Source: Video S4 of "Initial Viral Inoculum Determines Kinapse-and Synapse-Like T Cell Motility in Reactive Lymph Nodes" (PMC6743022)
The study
The authors transfer fluorescently labelled T cells into C57BL/6 mice, inject a low or high dose of the virus LCMV clone 13 into the foot hock one day later, and film the draining popliteal lymph node by intravital two-photon microscopy, to ask how the viral dose relates to T cell movement.

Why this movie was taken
It is the 72 h post-infection time point of the low-dose series (1-10 x 10^2 pfu). Display colours, given on the opening title card: polyclonal control T cells white; P14 CD8+ T cells, specific for LCMV gp33-41, green; SMARTA CD4+ T cells, specific for LCMV gp61-80, blue; high endothelial venules (HEV), labelled with injected anti-PNAd antibody, orange. Antigen-presenting cells are not labelled. Single panel, rendered from z-stacks (11-16 planes, 4 µm apart) taken every 20 s. The clock is min:s and reads 20:00 at the end. Scale bar 20 µm. The white arrowhead was added by the authors.

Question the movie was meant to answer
How do the three T cell populations move in the draining lymph node at this stage of low-dose infection, and do they differ from one another?

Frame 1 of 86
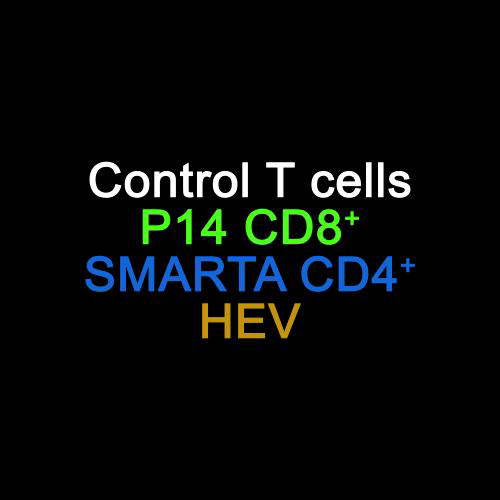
A draining lymph node lets rare T cells search for antigen: naive cells leave the blood across high endothelial venules, whose PNAd binds L-selectin, and then crawl through the T cell zone along the fibroblastic reticular network, guided by CCR7 ligands and scanning dendritic cells. In other intravital studies this crawling averages roughly 10 µm/min, with frequent turns. When a T cell receptor binds its peptide-MHC, calcium signalling and integrin adhesion slow or stop the cell; after hours to days of contact it detaches, regains motility and divides.

This movie compares three populations in one node. P14 CD8+ cells read gp33-41 on MHC class I, SMARTA CD4+ cells read gp61-80 on class II, and polyclonal T cells, mostly blind to the virus, report how permissive the tissue itself is to movement. If only the specific cells slow, antigen is the likely cause; if all slow, the environment has probably changed. Antigen-presenting cells are unlabelled, so contacts with them can only be inferred from arrest or tight circling.

At 72 h after a low dose, specific cells might still be engaged, or already be released and dividing. The opening card only names the populations and the venules, showing no tissue, so the node's state remains open.

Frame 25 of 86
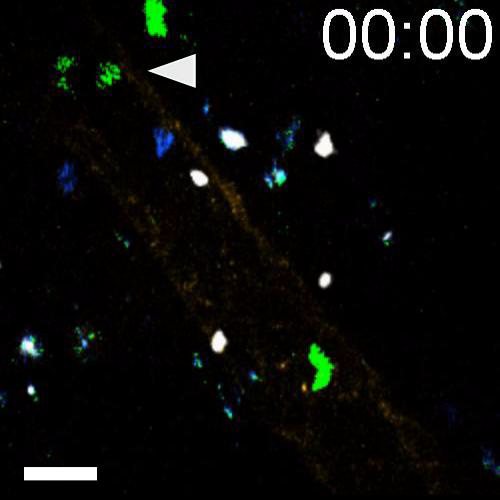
The node's tissue now comes into view at the start of the recording, with all three T cell populations around a high endothelial venule, the site where blood lymphocytes enter. Anti-PNAd outlines its two walls, roughly 22–27 µm apart, with a weakly labelled interior that is probably lumen.

Some P14 cells look larger than the controls: one overlapping the venule is bent and about 13 µm long, while most controls are compact at 4–7 µm. That would fit activated CD8+ blasts at 72 h, although an elongated crawling shape or brighter label could also make them look big. The few SMARTA cells are intermediate and slightly elongated. Cells overlapping the venule could be inside it, in its wall, or above or below it.

Small specks carrying several labels at once are probably autofluorescent phagocytes or cell debris, so they should not be counted as T cells. The arrowhead points at a compact P14 cell of 6–7 µm beside one venule wall; the authors' caption calls its behaviour synapse-like, meaning held as if in contact with an antigen-presenting cell. One time point cannot show who is moving or arrested.

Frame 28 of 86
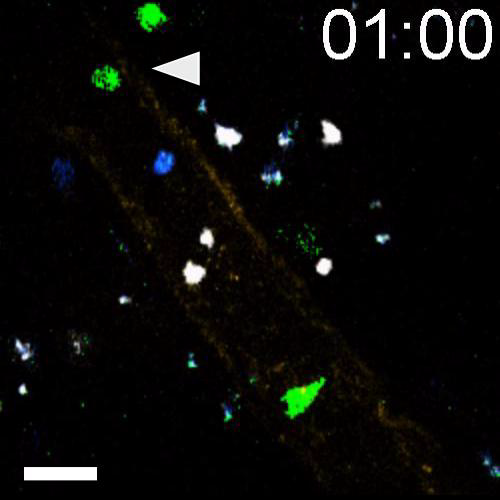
The node still lets T cells crawl freely, since two controls overlapping the venule cover about 16 and 20 µm in this minute, fast for lymph node T cells. They move toward each other along the vessel and in steps, so they are crawling; flowing blood would sweep both the same way and far faster. Controls outside the venule shift only a few micrometres, as pausing cells do, so speed varies within one population. The one nearest the marked wall carries a fringe of the other labels, like the autofluorescent specks, so it may not be a T cell at all.

The P14 cells also differ. The one over the venule travels roughly 9 µm and goes from bent to a broad front with a tapering rear, as a polarised crawling cell does. It slides over a fixed anti-PNAd speck, so that overlap is not uptake. The arrowed P14 cell and its neighbour stay put and look rounder, which could be antigen arrest or a pause. At about 8 µm across, they weaken my earlier reading of large blasts.

One SMARTA cell advances 5–6 µm while the other barely moves.

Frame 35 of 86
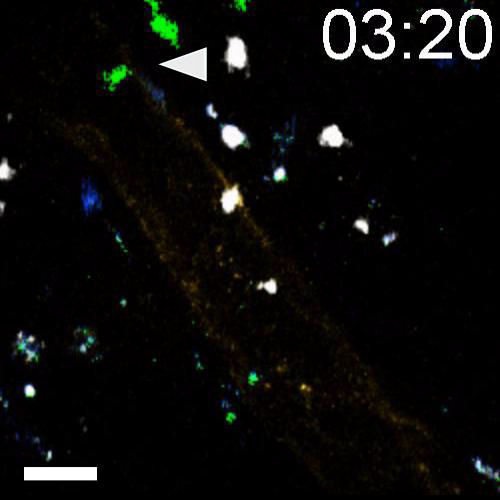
The node keeps all three populations crawling in a stop-and-go pattern, as each cell's adhesion and actin-driven protrusion switch on and off. Two controls over the venule meet at 01:20 and are apart again by 02:20. The control and SMARTA signals at 02:00 only repeat those at 01:40, so how long they stayed together is unknown, and their overlap means identities cannot be carried back to before the meeting. One covers about 14 µm in 40 s, then halts on the anti-PNAd wall, perhaps gripping or crossing it, though a cell above or below would look the same.

A SMARTA cell overlapping the lumen waits until at least 01:40, then dims, moves onto the marked wall and follows it, some 19 µm in all by 03:20. T cells in other nodes crawl this way in the narrow channel just outside the endothelium (PMC9715433). The other elongates and creeps roughly 10 µm.

The crawling P14 cell fades over about a minute, most likely leaving the imaged depth. The P14 pair near the arrowhead stays local but is not inert: the upper one extends a process and lengthens. At least one clean-edged control outside the venule also barely moves throughout, so pauses of this length are not specific to antigen.

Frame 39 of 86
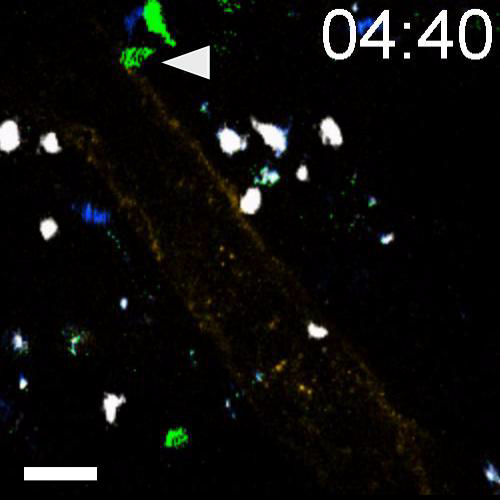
The node may now be passing a control T cell out of its high endothelial venule. The control that had halted on the anti-PNAd wall shifts gradually over 80 s from the wall itself to its outer side, about 5–6 µm. Exit across the endothelium would look like this; in other nodes that step takes a T cell about 1.5 min (PMC9715433). Crawling above or below the vessel would look the same.

Movement stays heterogeneous in every group. One control outside the venule covers about 25 µm, another over it about 18 µm, while two neighbours hardly move. A SMARTA cell well away from the venule is just as fast, roughly 25 µm in the minute from 03:40, so CD4+ cells that can read the virus are not slowed as a group.

The SMARTA cell on the wall jumps roughly 14 µm in 20 s, then slows beside the P14 pair for the last minute. They could be sharing an antigen-presenting cell, but nothing shows one, and depth could separate them. The left SMARTA cell creeps about 5 µm.

The arrowed P14 cell advances 7–8 µm along the wall, so it is not rigidly anchored; its partner stays local but reshapes, rounding and then extending a tail. Another P14 cell enters the imaged volume and drifts slowly.

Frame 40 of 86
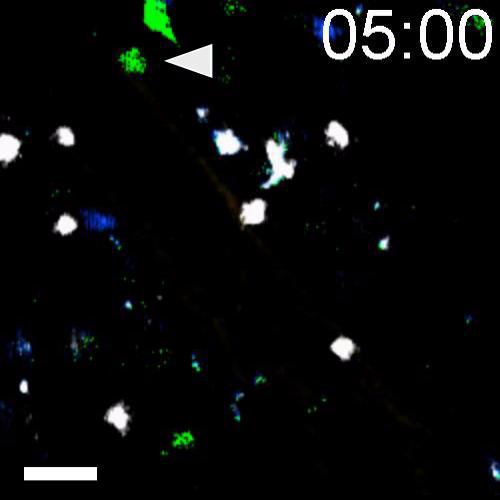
The node's T cells keep crawling unevenly. The control overlapping the venule covers about 8 µm in 20 s and goes from crescent-shaped to round, while two near the opposite wall shift only 4–5 µm. The fast SMARTA cell away from the venule gains roughly another 10 µm. The possible emigrant moves about 3 µm but still touches the wall's outer side, so this step neither confirms exit nor shows it entering the tissue.

Anti-PNAd fades along almost the whole venule at once, as it did briefly at 01:20, too fast and uniform for endothelium shedding its addressins; a depth shift or weaker detection is likelier, so cell brightness and size are unreliable across this step.

An elongated control now looks branched, probably because it overlaps a small neighbouring control and an autofluorescent cluster, both no longer separate.

The SMARTA cell beside the P14 pair largely disappears, so a lasting shared contact remains unsupported. The P14 pair stays local, and the left SMARTA cell shifts about 2 µm, barely more than the roughly 1 µm drift of fixed specks.

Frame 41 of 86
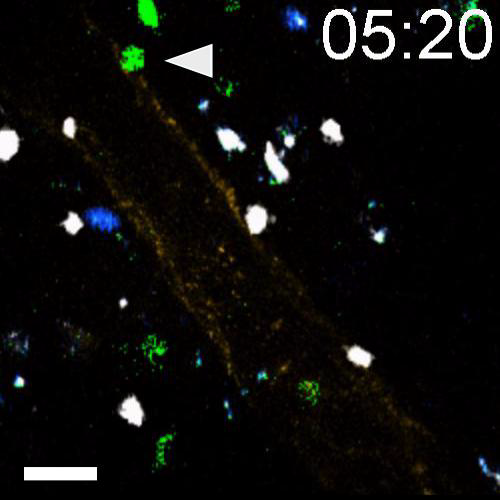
The node's T cells keep crawling at different speeds, and P14 cells are again among the movers. Well away from the pair, one P14 cell travels about 6 µm in 20 s and stretches out, as a polarised cell does. In the pair, the arrowed cell stays put and rounds up while the other pulls in its tail and shifts 3–4 µm, so if antigen holds them, it does so loosely.

Anti-PNAd returns along both walls, confirming that the earlier fade was a lapse in detection or depth. Three faint P14 cells may therefore only have become detectable again: one overlapping the venule, one outside the opposite wall, and one outside the marked wall. No SMARTA cell reappears beside the pair, so that one has probably left the imaged volume. Another SMARTA cell moves roughly 8 µm, while the left one, beside a control, barely moves.

Controls shift about 2–5 µm. The possible emigrant still touches the wall's outer side. The "branched" control separates into an elongated cell and a small neighbour, confirming overlap.

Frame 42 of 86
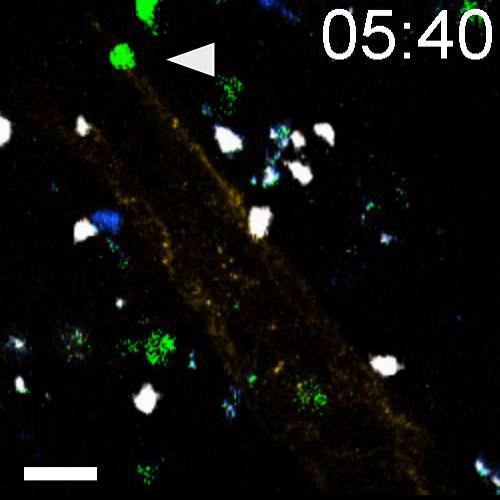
The node's controls again supply most of the clear movement, so the tissue still permits crawling. The elongated control advances about 7 µm in 20 s, shortening to a broad body with a thin rear as a migrating T cell does when it pulls in its uropod. It leaves the autofluorescent cluster behind, which confirms they were only overlapping. Another control goes from overlapping the anti-PNAd wall to lying outside it, about 7–8 µm away. This could be a second exit, but passing above or below would look the same. The first possible emigrant has stalled against the wall, its shift no larger than tissue drift.

One SMARTA cell stretches and crawls roughly 7 µm toward the edge of the imaged area. The left one barely moves while a control closes in and touches it, a contact that says nothing about antigen.

The P14 pair stays local, its lower cell rounded and shifting under 3 µm. The P14 cell that had stretched out has probably moved on and dropped partly out of depth, leaving a dim patch about 7 µm away.

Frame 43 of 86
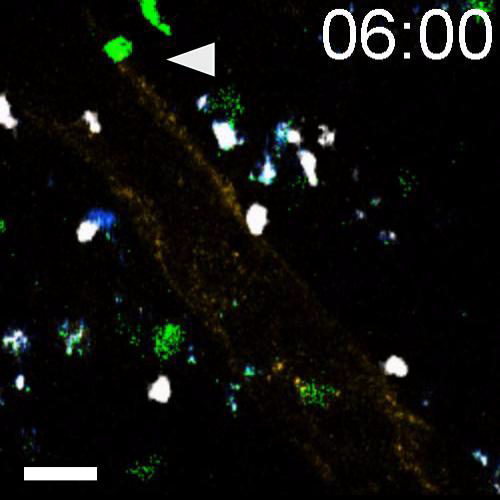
The node's T cells mostly make small steps and change shape in this interval, as in the low phase of stop-and-go crawling. The upper P14 cell of the pair narrows and draws out a long rear process, so it is polarised and remodelling its cytoskeleton while staying local. Its rounded partner shifts only about 2 µm, close to tissue drift. Loose antigen engagement or an ordinary pause would both fit. A dimmer P14 cell outside the venule moves about 3 µm, and the one overlapping the venule barely moves.

Controls are hardly faster: two cover about 4–5 µm, while another swings round and elongates with little net travel. The first possible emigrant rounds into a smooth oval and stays against the anti-PNAd wall. The second moves 2–3 µm farther outside, consistent with exit but not proof.

The left SMARTA cell and its control neighbour remain in contact with little net movement, probably coincidental crowding. The crawling SMARTA cell is no longer visible, having probably left the imaged area. Slowness here is therefore not confined to antigen-specific cells.

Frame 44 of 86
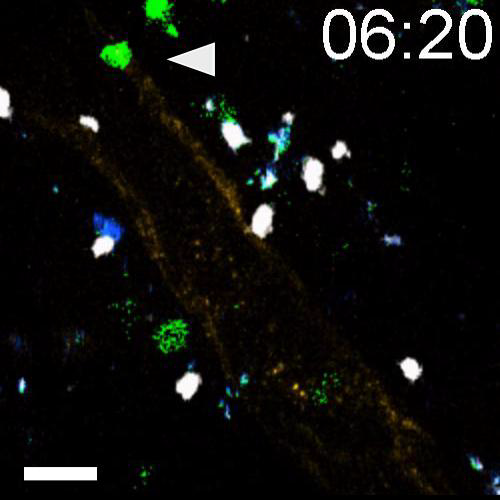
The node's controls speed up again, ending the shared lull: the one beside the dim P14 cell covers about 8 µm in 20 s, and another outside the opposite wall about 5–6 µm. The second possible emigrant moves roughly 4 µm farther from the anti-PNAd wall, still consistent with exit, while the first stays against its wall, its shift close to tissue drift.

The left SMARTA cell lengthens and moves about 3 µm while its control neighbour shifts about 6 µm, yet they remain touching. Both are motile, so this looks more like cells sliding past each other than a stable contact.

The upper P14 cell rounds up, its rear process reduced to a small piece almost separate from the body, probably a retracting uropod with a thin neck out of view. Its partner and the dim P14 cell move under 2 µm, so P14 cells are the slower group here. Autofluorescent clusters also fade, so the dimmer P14 signals probably reflect a depth shift.

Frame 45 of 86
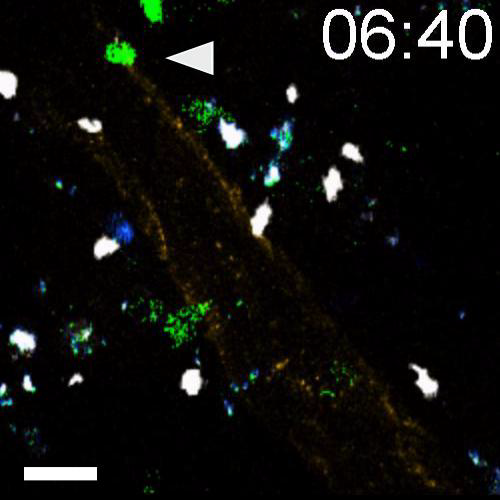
The node's P14 cells split further in their behaviour, which weakens my last reading of them as the slower group. The dim P14 cell outside the opposite wall pushes a broad process onto that wall and its centre shifts about 5 µm, so it has probably repolarised and resumed crawling. A second dim P14 cell, outside the marked wall, slips past the stationary mixed-label cell and moves 4–5 µm toward the vessel. The pair stays within about 2 µm. The upper cell's small rear piece is gone, fitting the proposed uropod retraction, so local holding does not mean an inert cytoskeleton.

Several controls keep pace: three shift about 5–7 µm in 20 s. The probable second emigrant elongates with a thin trailing tail and moves about 5 µm, mostly parallel to the venule rather than farther from it. The first stays against its wall, now drawn out with a thin process pointing into the tissue, still without detaching.

The left SMARTA cell dims and shifts 3–4 µm toward the venule while the control beside it barely moves; they still touch. Controls newly visible at the edge probably entered the imaged depth.

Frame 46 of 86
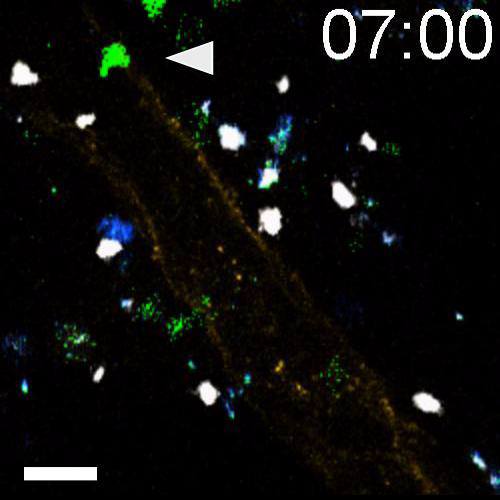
The node's first possible emigrant has now let go of the venule. This control rounds up and lies about 3 µm outside the anti-PNAd wall, while the wall itself drifts slightly the other way. Pulling in its rear after crossing the endothelium would look like this, although it was never clearly seen inside the lumen, so passage above or below remains possible. The probable second emigrant also draws in its tail and moves about 6 µm, still roughly along the vessel.

Most other controls step 4–6 µm in 20 s, so the tissue remains permissive. The left SMARTA cell broadens but barely travels, still touching its control neighbour.

Two dim P14 cells are now at the venule from opposite sides. The one at the opposite wall breaks into dim patches, the foremost lying on the anti-PNAd itself, so its front has kept its place on the wall while its body lags; partial loss from the imaged depth explains the fading. The one outside the marked wall narrows and reaches it. The arrowed P14 cell only pushes out a lobe while shifting about 2 µm.

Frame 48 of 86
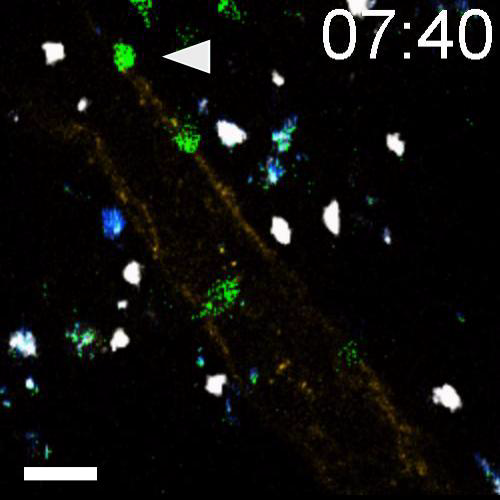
The node's P14 cells are not uniformly held in place, since two of them cross a venule wall in projection within these 40 s. The dim one at the opposite wall travels roughly 10–15 µm and now overlaps the lumen with a narrow end still on the wall, so its process did precede crawling. The other slides over the marked wall from the tissue side, about 6 µm, and brightens as it does so, probably by entering the imaged depth. Crawling over or under the vessel is likelier than re-entry into blood. The arrowed P14 cell, by contrast, withdraws its lobe and rounds up without real travel.

The left SMARTA cell also compacts and barely travels, but its control neighbour leaves, moving about 9 µm, which supports a passing encounter. Other controls cover about 7–11 µm, and the first possible emigrant lies farther from its wall. Control and SMARTA signals look unchanged at 07:20 while P14 and anti-PNAd update, probably a repeated image, so that apparent pause is not behaviour.

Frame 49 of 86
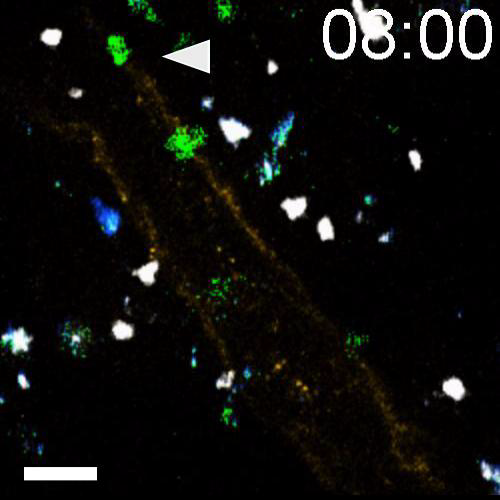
The node's P14 cells divide between crawlers and a holder. The P14 cell that has just crossed the marked wall spreads across it, its visible outline growing from about 7 to 11 µm while its centre barely moves, as a cell does when it flattens or pushes out a lobe; rising into depth would add to the apparent size. The arrowed P14 cell, farther up the same wall, narrows and shifts about 2 µm, little beyond drift. Local antigen contact or weak traction would both fit that. The P14 cell that crossed the opposite wall fades to scattered signal over the lumen and loses its narrow end, most likely leaving the imaged depth, which suits passage over or under the vessel better than arrest.

The left SMARTA cell extends a process away from the venule and moves about 3 µm, so its compact phase was a pause.

Controls still reach about 7 µm in 20 s. One just outside the venule, probably the first possible emigrant, moves deeper into the tissue by that much. The former SMARTA neighbour instead moves 4–5 µm to the opposite wall's outer side, so touching a wall need not mean a cell is exiting.

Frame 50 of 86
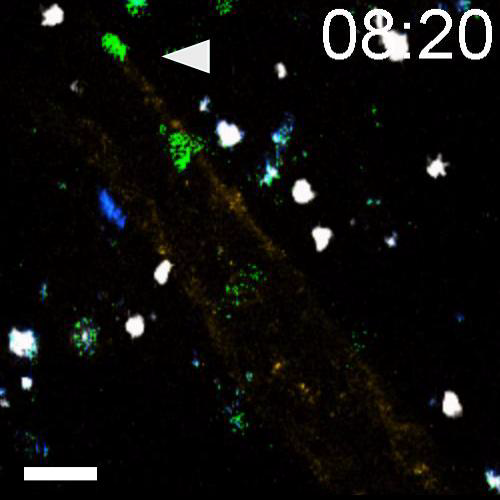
The node's P14 cells keep remodelling at different depths and speeds. The P14 cell that crossed the marked wall draws in much of its lobe and extends a tapered end over the venule lumen while its centre shifts only about 2 µm, so it is repolarising away from the wall. The arrowed P14 cell moves even less, still fitting local antigen contact or poor traction.

The other P14 cell over the lumen persists as two faint patches spread about 5 µm farther across, so my reading that it had left the imaged depth was premature; it probably lies at its edge, still crawling over or under the vessel.

The left SMARTA cell narrows and aligns with the wall. Anti-PNAd and autofluorescent clusters nearby shift 2–3 µm too, so neither its small displacement nor most of the 4 µm step by the control beside that wall can be counted as crawling.

Elsewhere controls still travel about 5–8 µm in 20 s, and two round up, so the tissue remains permissive.

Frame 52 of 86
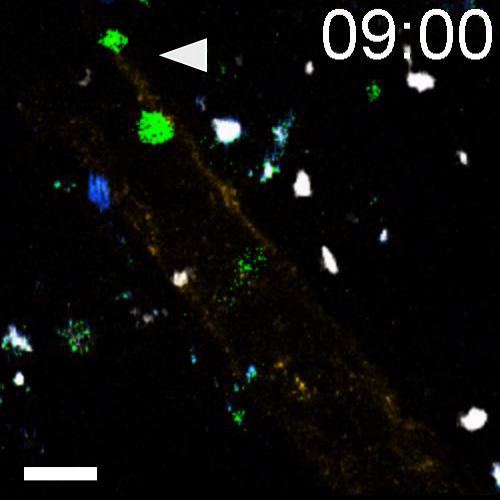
The node's P14 cell that crossed the marked wall now crawls on, while the arrowed P14 cell holds. In 40 s the crosser travels about 9 µm along the anti-PNAd wall toward the arrowed cell, well beyond the 1–3 µm drift of fixed structures. It first stretches along the wall while covering most of the distance, then slows and rounds up to about 10 µm across, as when a protrusion finally gains traction. The arrowed cell hardly travels, although both share the same stretch of wall, so the tissue there does not stop P14 cells in general; a local contact of the arrowed cell is a better candidate. A faint P14 cell becomes clearer away from the venule, probably rising into depth.

The left SMARTA cell broadens and moves about 6 µm along the opposite wall, perhaps half of it drift.

Controls remain the fastest, one covering about 12 µm and two others 6–7 µm, yet some barely move. The control beside the opposite wall moves about 5 µm onto it, against the wall's drift, so it was not simply moving out of the venule.

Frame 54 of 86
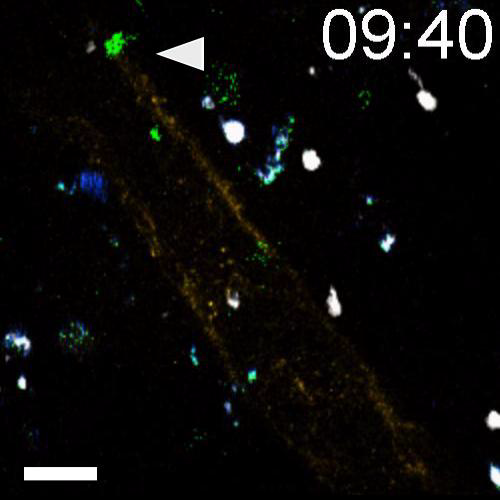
The node loses sight of the P14 cell that crossed the marked wall: it shrinks in place from about 10 to 7 to 3 µm across over 40 s, without moving sideways. The arrowed P14 cell and the nearby anti-PNAd wall stay visible, so a general loss of signal is unlikely; the cell is most likely crawling out of the imaged depth, and its earlier rounding may have marked a turn in depth rather than a slowdown. The arrowed cell remains local, becoming irregular with a thin process. The other faint P14 cell overlapping the lumen creeps some 7 µm onto the marked wall much farther along the vessel, probably still passing over or under it, and a new dim P14 cell appears in the tissue outside that wall.

The control on the opposite wall accelerates, moving about 6 then 10 µm to overlap the lumen while dimming. That also suits passage over or under better than exit. Another control covers about 12 µm alongside the venule, and one trails a long uropod. The left SMARTA cell moves only about 3 µm, close to drift.

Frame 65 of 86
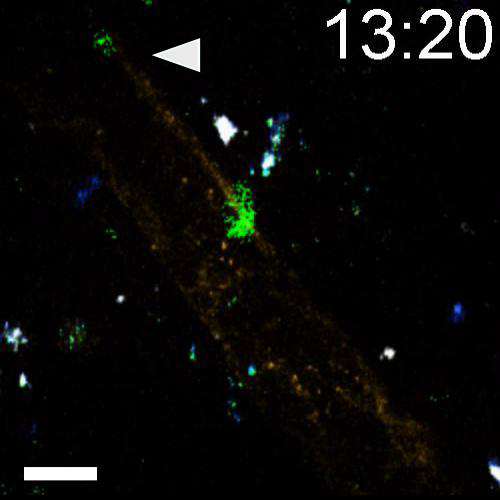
The node's P14 cells now include one moving at control-like speed, so antigen is not arresting this population as a whole. The faint P14 cell outside the venule crawls about 35 µm net in 3 min 40 s, slowly at first, faster from 11:00 to 12:00 as it slips past the stationary mixed-label cell, then slower on the anti-PNAd wall. There it rounds to about 12 µm and lengthens to 15 µm, reviving the possibility of an activated blast that I had played down, though its brightening is probably a move into depth. A second P14 cell leaves the wall outward by some 12 µm and fades. The arrowed P14 cell stays within 2–3 µm while dimming to faint specks, probably near the edge of depth; it is the best remaining candidate for antigen engagement.

The other groups split likewise: one control crosses about 40 µm in 3 min. A newly visible SMARTA cell covers roughly 20–25 µm, then nearly stops; the left one stays local. The stationary mixed-label cell shifts barely 2 µm in all this time, but it looks more like an autofluorescent macrophage than a paused T cell, so it is a poor yardstick for antigen-independent arrest.

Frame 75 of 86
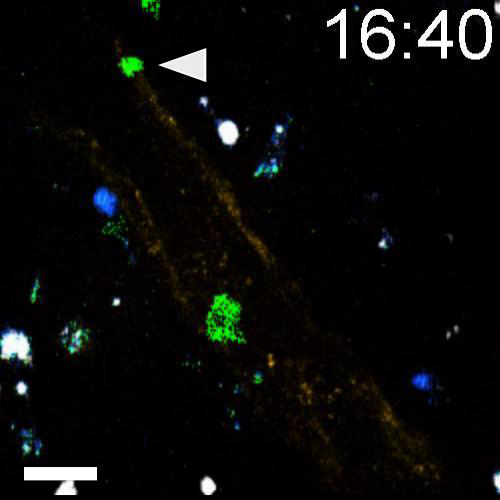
The node's visible crawlers are now mostly antigen-specific cells, partly because few controls remain in view, so at this stage the specific cells are not, as groups, held by antigen. The large P14 cell leaves the anti-PNAd wall, briefly trailing a scrap of its rear, and travels about 29 µm over the venule in 3 min 20 s, slowing twice. It stays about 11 by 14 µm, against 6–7 µm for the arrowed P14 cell, which strengthens the blast reading, although its speckled outline may be widened by lying near the edge of depth. It may be crawling over, under or inside the vessel.

A dim P14 signal, probably one cell, crosses to the left SMARTA cell and passes it within about a minute, a brief encounter rather than a held contact. That SMARTA cell probes, rounds and moves about 5 µm; another sits until 14:40, then crawls roughly 19 µm in 100 s.

The arrowed P14 cell brightens again and creeps some 8 µm along the wall beyond drift. At under 3 µm/min it is far slower than the crawlers, so any engagement is loose rather than fixed.

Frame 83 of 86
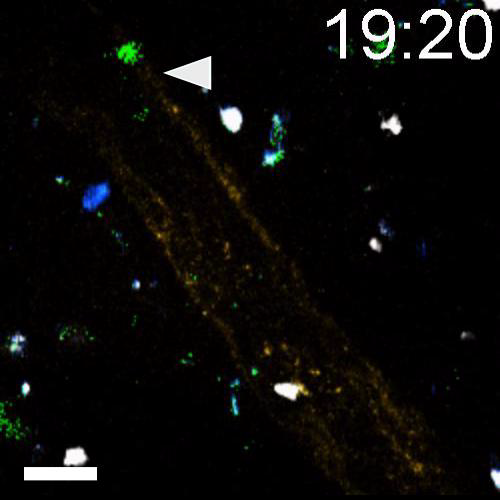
The node lets all three populations crawl, though not evenly. A control from beyond the venule advances steadily, about 34 µm in 160 s (perhaps 3 µm of it drift), and ends overlapping the vessel. That rate, near 12 µm/min, is ordinary for unengaged T cells.

One SMARTA cell waits, then elongates and covers nearly 20 µm between 17:00 and 18:00 before dimming; a faint trace continues the same way at the edge of depth, making about 35 µm from 17:00 to 19:20, as fast as the control. The left SMARTA cell reshapes repeatedly but ends only about 4 µm farther from the wall.

The large P14 cell fades within a minute while anti-PNAd persists, so it probably crawled out of depth, favouring passage over or under the vessel. The arrowed P14 cell remodels but scarcely moves beyond tissue drift, which keeps local engagement possible. The equally still mixed-label cell does not argue against that, since it is probably not a T cell; but without labelled antigen-presenting cells, staying put alone cannot prove contact.

